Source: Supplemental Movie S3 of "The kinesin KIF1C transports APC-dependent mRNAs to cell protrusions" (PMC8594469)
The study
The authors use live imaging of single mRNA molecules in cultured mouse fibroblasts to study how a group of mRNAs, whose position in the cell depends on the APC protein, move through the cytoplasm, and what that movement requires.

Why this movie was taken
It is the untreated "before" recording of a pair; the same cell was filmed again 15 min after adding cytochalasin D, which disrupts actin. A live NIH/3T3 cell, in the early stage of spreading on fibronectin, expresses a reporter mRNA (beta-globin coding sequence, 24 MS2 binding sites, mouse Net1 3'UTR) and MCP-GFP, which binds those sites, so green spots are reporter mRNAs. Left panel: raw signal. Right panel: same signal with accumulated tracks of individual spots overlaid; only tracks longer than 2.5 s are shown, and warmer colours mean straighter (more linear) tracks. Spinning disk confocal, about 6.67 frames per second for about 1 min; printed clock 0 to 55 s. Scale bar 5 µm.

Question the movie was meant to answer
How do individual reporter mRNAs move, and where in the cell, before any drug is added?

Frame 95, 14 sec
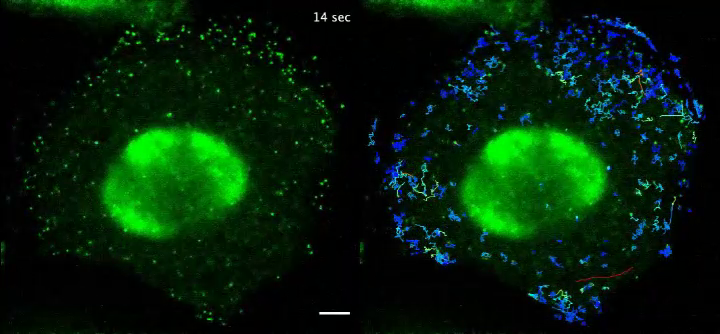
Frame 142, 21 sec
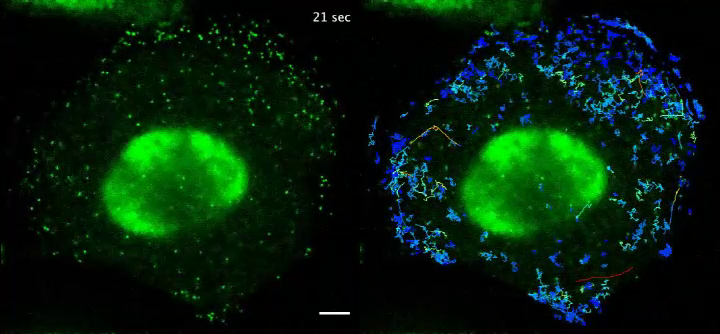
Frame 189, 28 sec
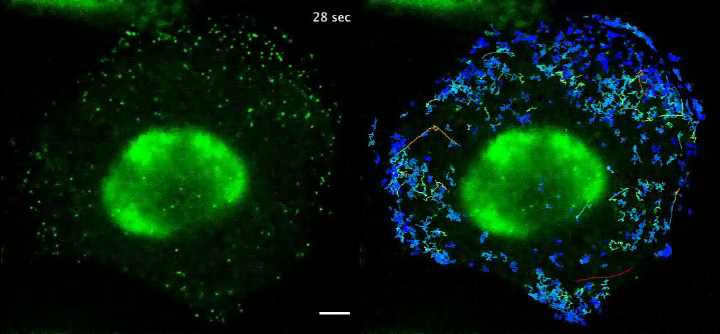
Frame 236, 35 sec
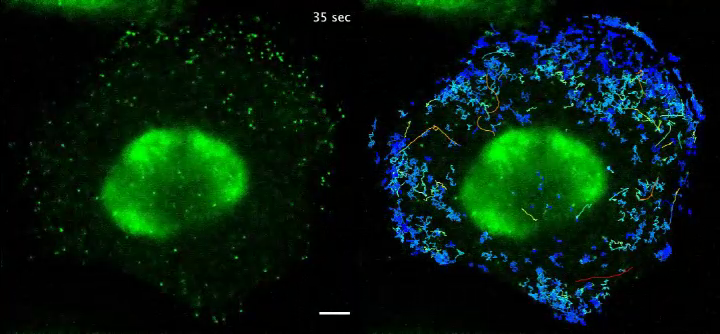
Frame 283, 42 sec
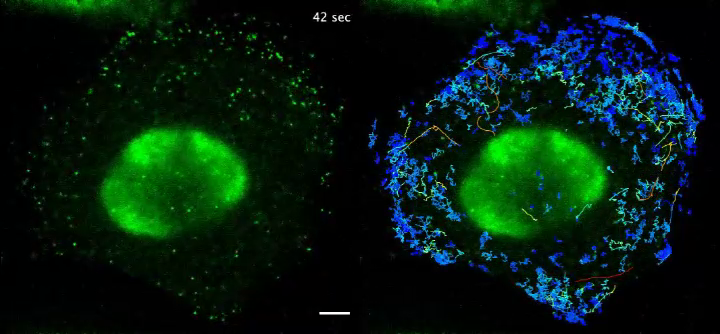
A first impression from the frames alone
Two reporter mRNAs use the same curved, edge-parallel route in the same direction, about 17 s apart. Seen: one mRNA follows a smooth curve parallel to the margin at about 21-24 s (about 7 µm, 2.3 µm/s), and a second covers about 4.5 µm of the same curve in the same direction at 38-41 s. Other edge-parallel runs occur on both flanks. Known: microtubules near a spreading edge can bend and run parallel to it. Inference: a persistent microtubule or bundle may act as a peripheral lane that redistributes mRNAs along the edge after radial delivery. The usual picture, centre to protrusion, does not predict this step. Only two passages on one path were seen, so chance overlap is possible.

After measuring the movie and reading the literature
Messenger RNAs sometimes share one-way lanes near cell edge
Two, and probably three, single messenger RNAs ran the same way along one curved route just inside a spreading cell's edge within about 20 seconds; three cells pooled show 18 such same-way shared paths where chance predicts about 9, but no single cell is decisive and the rail itself was never imaged.

The deciding tests come first: no microtubule label, no control-3'UTR movie and no longer recording exist here, so the rail is inferred; and taken alone this cell is not robust, because without the lane's own two pairs its path reuse is not above chance (p = 0.24).

A cell that ships messenger RNA to its edges could use fresh routes each time or standing rails. The first reader saw two reporter mRNAs take the same curved path just inside a spreading fibroblast's margin and proposed a persistent microtubule serving as a peripheral lane.

The runs are real. In the raw panel one mRNA waits, then glides 7.0 µm at 2.7 µm/s (frames 143-160). A second, starting 15.6 s later, covers 7.2 µm at 2.4 µm/s the same way, though it is lost for four frames beside a brighter spot. A kymograph revealed a third, partial passage from frame 209, missed by the reader and 0.14 µm from the second. The first and second are looser, 0.37 µm apart at the median and up to 0.7 µm, so one filament, neighbours and a bundle remain open. One short run near the lane went backwards.

Is this chance? I counted time-separated runs sharing a path, against runs rotated slightly about the nucleus. Same-direction pairs were 7 against 3.35 here, 8 against 4.1 in S1 and 3 against 1.8 in S5: together 18 against 9.25, p = 0.004, and 11 against 5.9, p = 0.026, without the discovery cell. Against this, runs over 3 µm give only p = 0.06 pooled, the same cell after cytochalasin shows no excess (1 against 0.9), and the nocodazole and KIF1C-depleted movies expect too few pairs to tell. Nocodazole even showed extra opposite-direction pairs under the loose threshold. Long runs near the edge were edge-parallel in 57 of 114 cases across the three cells, a third being random; 4 of 16 in nocodazole.

The simplest explanation is a microtubule or bundle along this margin, used by successive, probably KIF1C-driven, mRNAs. Speed and the paper's drug results fit. Motor, polarity and any role in spreading mRNA along the edge are untested on this lane.

The paper's Figures 3, 4, 6, S3, S4 and S6 count long directed tracks but do not score path sharing or edge orientation. Repeated use of one microtubule by successive kinesins is known (PMC2749942). What remains new is modest: single mRNAs sharing an edge-parallel route, shown directly in one cell and statistically in three pooled.

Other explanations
Chance superposition of independent routes in a crowded margin: about 20%. For: S3 null gives about 3 of 7 pairs; stricter runs lose the excess in S3. Against: a third pass, 0.14 µm match, 11 vs 5.9 in the two other cells.
Within the main explanation, several neighbouring microtubules rather than one: about 45%; the 0.4-0.7 µm offset of passages 1 and 2 favours it, the match of 2 and 3 favours one rail.
Same molecule circling back: about 5%; a spot at passage 1's end is still seen intermittently when passage 2 begins, but a spot was there earlier too.
Actin or flow, under 3%: too fast, and the paper's directed tracks survive cytochalasin.
Tracking or drift artefact, under 3%: runs visible in raw frames; stationary spots stay put.
Edge-parallel share merely reflecting the microtubule array or my hand-drawn outlines: cannot tell.

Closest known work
PMC2749942 (opened; nearest for reuse): in COS cells single Kinesin-1 motors move repeatedly on a few linear tracks; Kinesin-3 KIF1A is non-selective. Same: successive molecules on one track. Differs: truncated motors, no mRNA, no edge geometry.
PMC8594469 (opened, source; nearest for the cargo): same mRNA, microtubule- and KIF1C-dependent runs, 2.6 µm/s; no reuse or edge-orientation analysis found.
PMC12002053 (opened): same assay, percent directed tracks; passages found do not treat either point.
PMC6698575 (opened): 3T3 cells, 959 of 1148 growing ends within 10 µm of the margin head to the edge; no cargo.
PMC2585615 and PMC11275710: abstracts or openings only.
Left as new: successive single mRNAs sharing an edge-parallel route, one cell shown directly and a modest statistical excess in three.

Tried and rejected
Automatic cell segmentation kept only the perinuclear zone; its counts are discarded and outlines drawn by hand. Scripts in checks failed. A candidate pass at f54-67 did not hold up. Measurements against my reading: S3 without the lane pairs p 0.24; S3 runs >=3 µm 2 vs 1.6; S3 overlap >2.5 µm 2 vs 1.0; pooled >=3 µm p 0.06; S4 1 vs 0.9; S5 alone p 0.26; edge-parallel share in S1 p 0.08 and S6 p 0.38; a reverse run near the lane; opposite-direction excess in nocodazole 4 vs 1.1 (p 0.03), gone with stricter runs, which shows the looser test can give an excess without microtubules. No multiple-testing correction. Not possible: microtubule label, control-3'UTR movie, longer recording. Not opened: S7-S10.

